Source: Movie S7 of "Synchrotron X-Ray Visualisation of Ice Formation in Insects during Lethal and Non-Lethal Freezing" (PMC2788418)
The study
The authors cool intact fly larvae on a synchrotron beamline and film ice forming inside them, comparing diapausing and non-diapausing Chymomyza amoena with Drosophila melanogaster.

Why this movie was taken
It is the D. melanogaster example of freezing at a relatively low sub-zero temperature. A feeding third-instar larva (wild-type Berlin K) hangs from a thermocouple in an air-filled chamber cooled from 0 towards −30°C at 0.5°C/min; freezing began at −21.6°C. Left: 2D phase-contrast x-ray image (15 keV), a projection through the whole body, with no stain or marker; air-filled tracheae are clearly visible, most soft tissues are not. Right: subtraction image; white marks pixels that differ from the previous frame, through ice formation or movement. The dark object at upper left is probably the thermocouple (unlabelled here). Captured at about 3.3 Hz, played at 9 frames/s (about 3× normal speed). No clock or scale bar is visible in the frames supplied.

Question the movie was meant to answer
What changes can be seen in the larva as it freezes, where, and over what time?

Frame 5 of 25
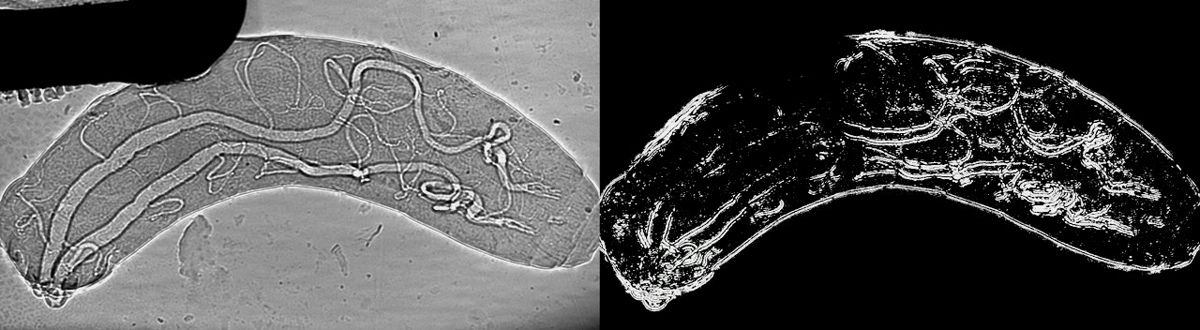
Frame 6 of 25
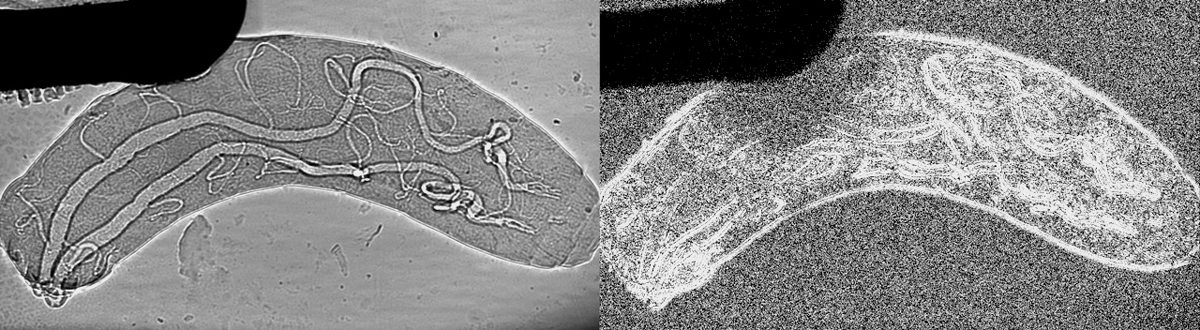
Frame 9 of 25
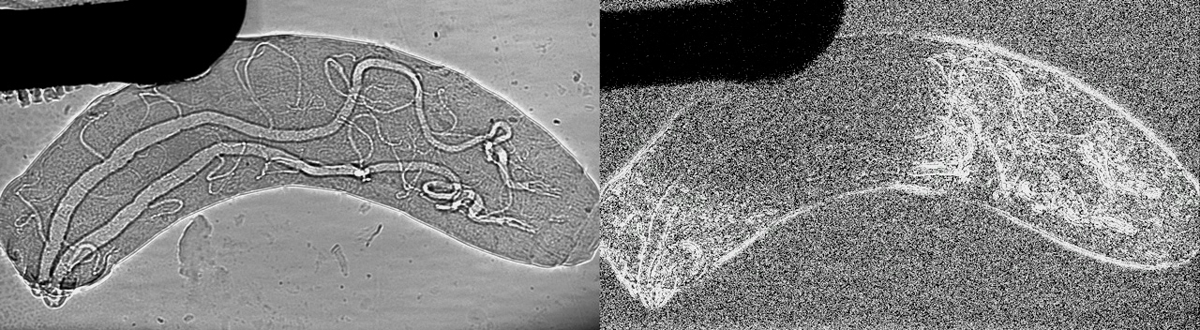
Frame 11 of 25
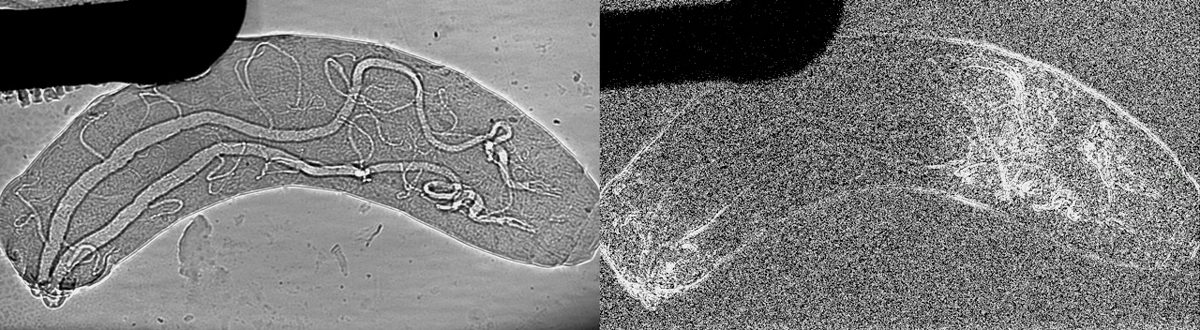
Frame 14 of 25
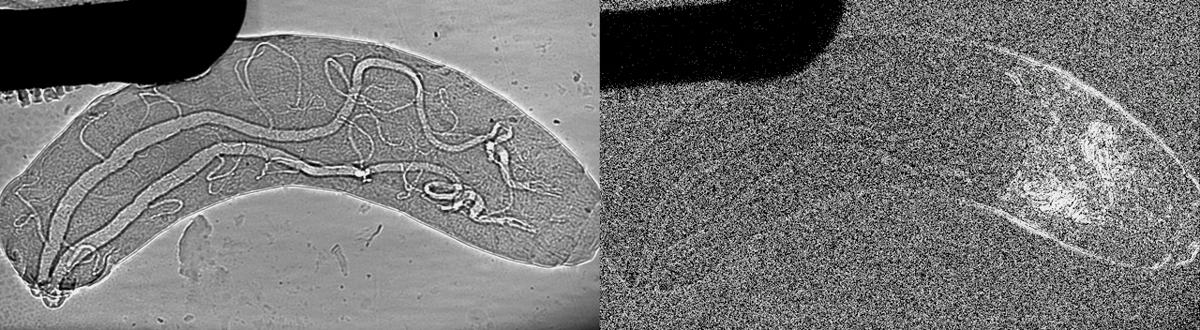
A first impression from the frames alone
A one-frame burst in the tail reaches along the trunks into tissue that had already gone still. Seen: tail activity is fading by frame 9. In frame 10 it flares, with long streaks along the facing edges of both posterior trunks reaching well toward mid-body. It is weaker in frames 11-12 and near background in frame 13. The notes measured a lasting narrowing of the ventral trunk at this step, but not that the burst reverses the local decay or that the trunk edges move inside the supposedly locked zone. Inference: stored strain may be released suddenly (stick-slip), late fluid between the trunks may freeze in one step, or gas may shift through the spiracles. Established knowledge: freezing releases heat, and warming expands tracheal gas. However, gas expansion alone would not narrow an open trunk.

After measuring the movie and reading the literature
A hidden band swells suddenly in a freezing maggot
About two seconds into the freezing of one fruit-fly larva, a long band of tissue that had almost stopped changing lit up along two borders and inside within a single 0.3-second frame, and one wall of the adjoining air tube was permanently dented inward.

As this fly larva froze at -21.6 C, change in its hind half was dying away, then returned in one frame. Tail activity fell to 6.1 grey levels in frame 9, rose to 8.5 in frame 10 and decayed to near noise by frame 13. Landmarks stayed still and head-end activity declined smoothly, so a jolt or long interval is unlikely.

The upper wall of the lower tracheal trunk stepped into the lumen by nearly 1 px near the tail, fading to 0.06 px toward mid-body, while the opposite wall stayed put. The lumen narrowed from 18.5 to 17.1 px there and never recovered.

The first reader's second streak needs correcting. It is not the edge of the upper trunk: it crosses it obliquely. Along this line frame 10 stands out from sideways-shifted paths and from all 15 other frames tested. Between it and the lower trunk lies a band of tissue in which 22 of 27 tiles became more active in frame 10, against 5 of 29 outside, where fading continued.

Several results limit the claim. No front end cap was found, so the band is not shown to be a closed compartment; the forward line also changed in frame 8; and tail tissue outside the band rose too. The interior change is small.

I infer, at about 0.6, that an elongated fluid-rich space, such as gut, dorsal vessel or a haemolymph sinus, froze late or was suddenly distended and dented the neighbouring trachea. Release of strain along a boundary is the main rival (0.25). Gas movement is unlikely because the other trunk did not narrow. The organ, pressure and cause are untested, and there is no thermometry.

This is one event in one larva. None of five other movies showed a second, but my screen would have missed this one's tail streaks, so that absence is weak.

The source paper knows the class of event: isolated compartments freezing (Figure 5) and one gut freezing separately in another species at -3.0 C, seen mainly as an outline (Figure 6). It calls that the only compartmentalised case. Figure 4 shows this larva only at wide intervals, and Figures 7-9 give whole-animal totals. Displacement was sampled in six frames per sequence. Searches found nothing closer. I judge this real and a new case of a known kind; the fresh part is the abrupt, lasting, one-sided tracheal dent.

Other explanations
1) Release of stored strain (crack or slip along a tissue or ice boundary), 0.25. For: sudden, permanent, no closed end; interior change could be slight motion of existing ice texture. Against: change fills the band between two borders and drops outside.
2) Gas shift through the spiracles, 0.05. For: lumen narrows. Against: one wall of one trunk only; the other trunk changes 18.6 -> 19.1 px in its clearest stretch.
3) Liquid film entering the lumen, 0.04. Against: wall band moves bodily without an obvious second edge.
4) Rigid motion, long frame gap or display artefact, 0.03. Against: static landmarks, still opposite wall, smooth head-end activity; fading outside the band.
5) Ordinary gradual distension, 0.03: explains slow tail creep in frames 6-13, not the step.

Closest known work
Nearest: PMC2788418 (source, opened): Figure 6 gut outline and Figure 5 isolated events are the same kind. Differs: Figure 6 is C. amoena at -3.0 C, 67.6 s after onset, no tracheal dent reported; here D. melanogaster at -21.6 C, about 2 s after onset. Left as new: the one-frame, one-sided, lasting tracheal dent and a second candidate compartment event. PMC2586655 (opened by keyword): MRI of larvae; passages returned concern water distribution, no real-time step. PMC9860888 (opened, keywords had no match). PMC12168606 (abstract opening only): x-ray diffraction of supercooled beetle larvae. Four searches gave nothing nearer.

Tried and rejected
Rigid translation; long frame gap; 'facing edges of both trunks'. My own first claim of a closed outline is withdrawn: front cap test negative. My first claim that the interior stayed quiet is replaced: it rose in 22 of 27 tiles. Forward lower line is not unique to frame 10 (frame 8 also -2.8). First registration script failed, rerun. Raw change counts in S2-S4 were dominated by keyframes and repeats, not used. Streak screens were insensitive, so their negatives carry little weight.

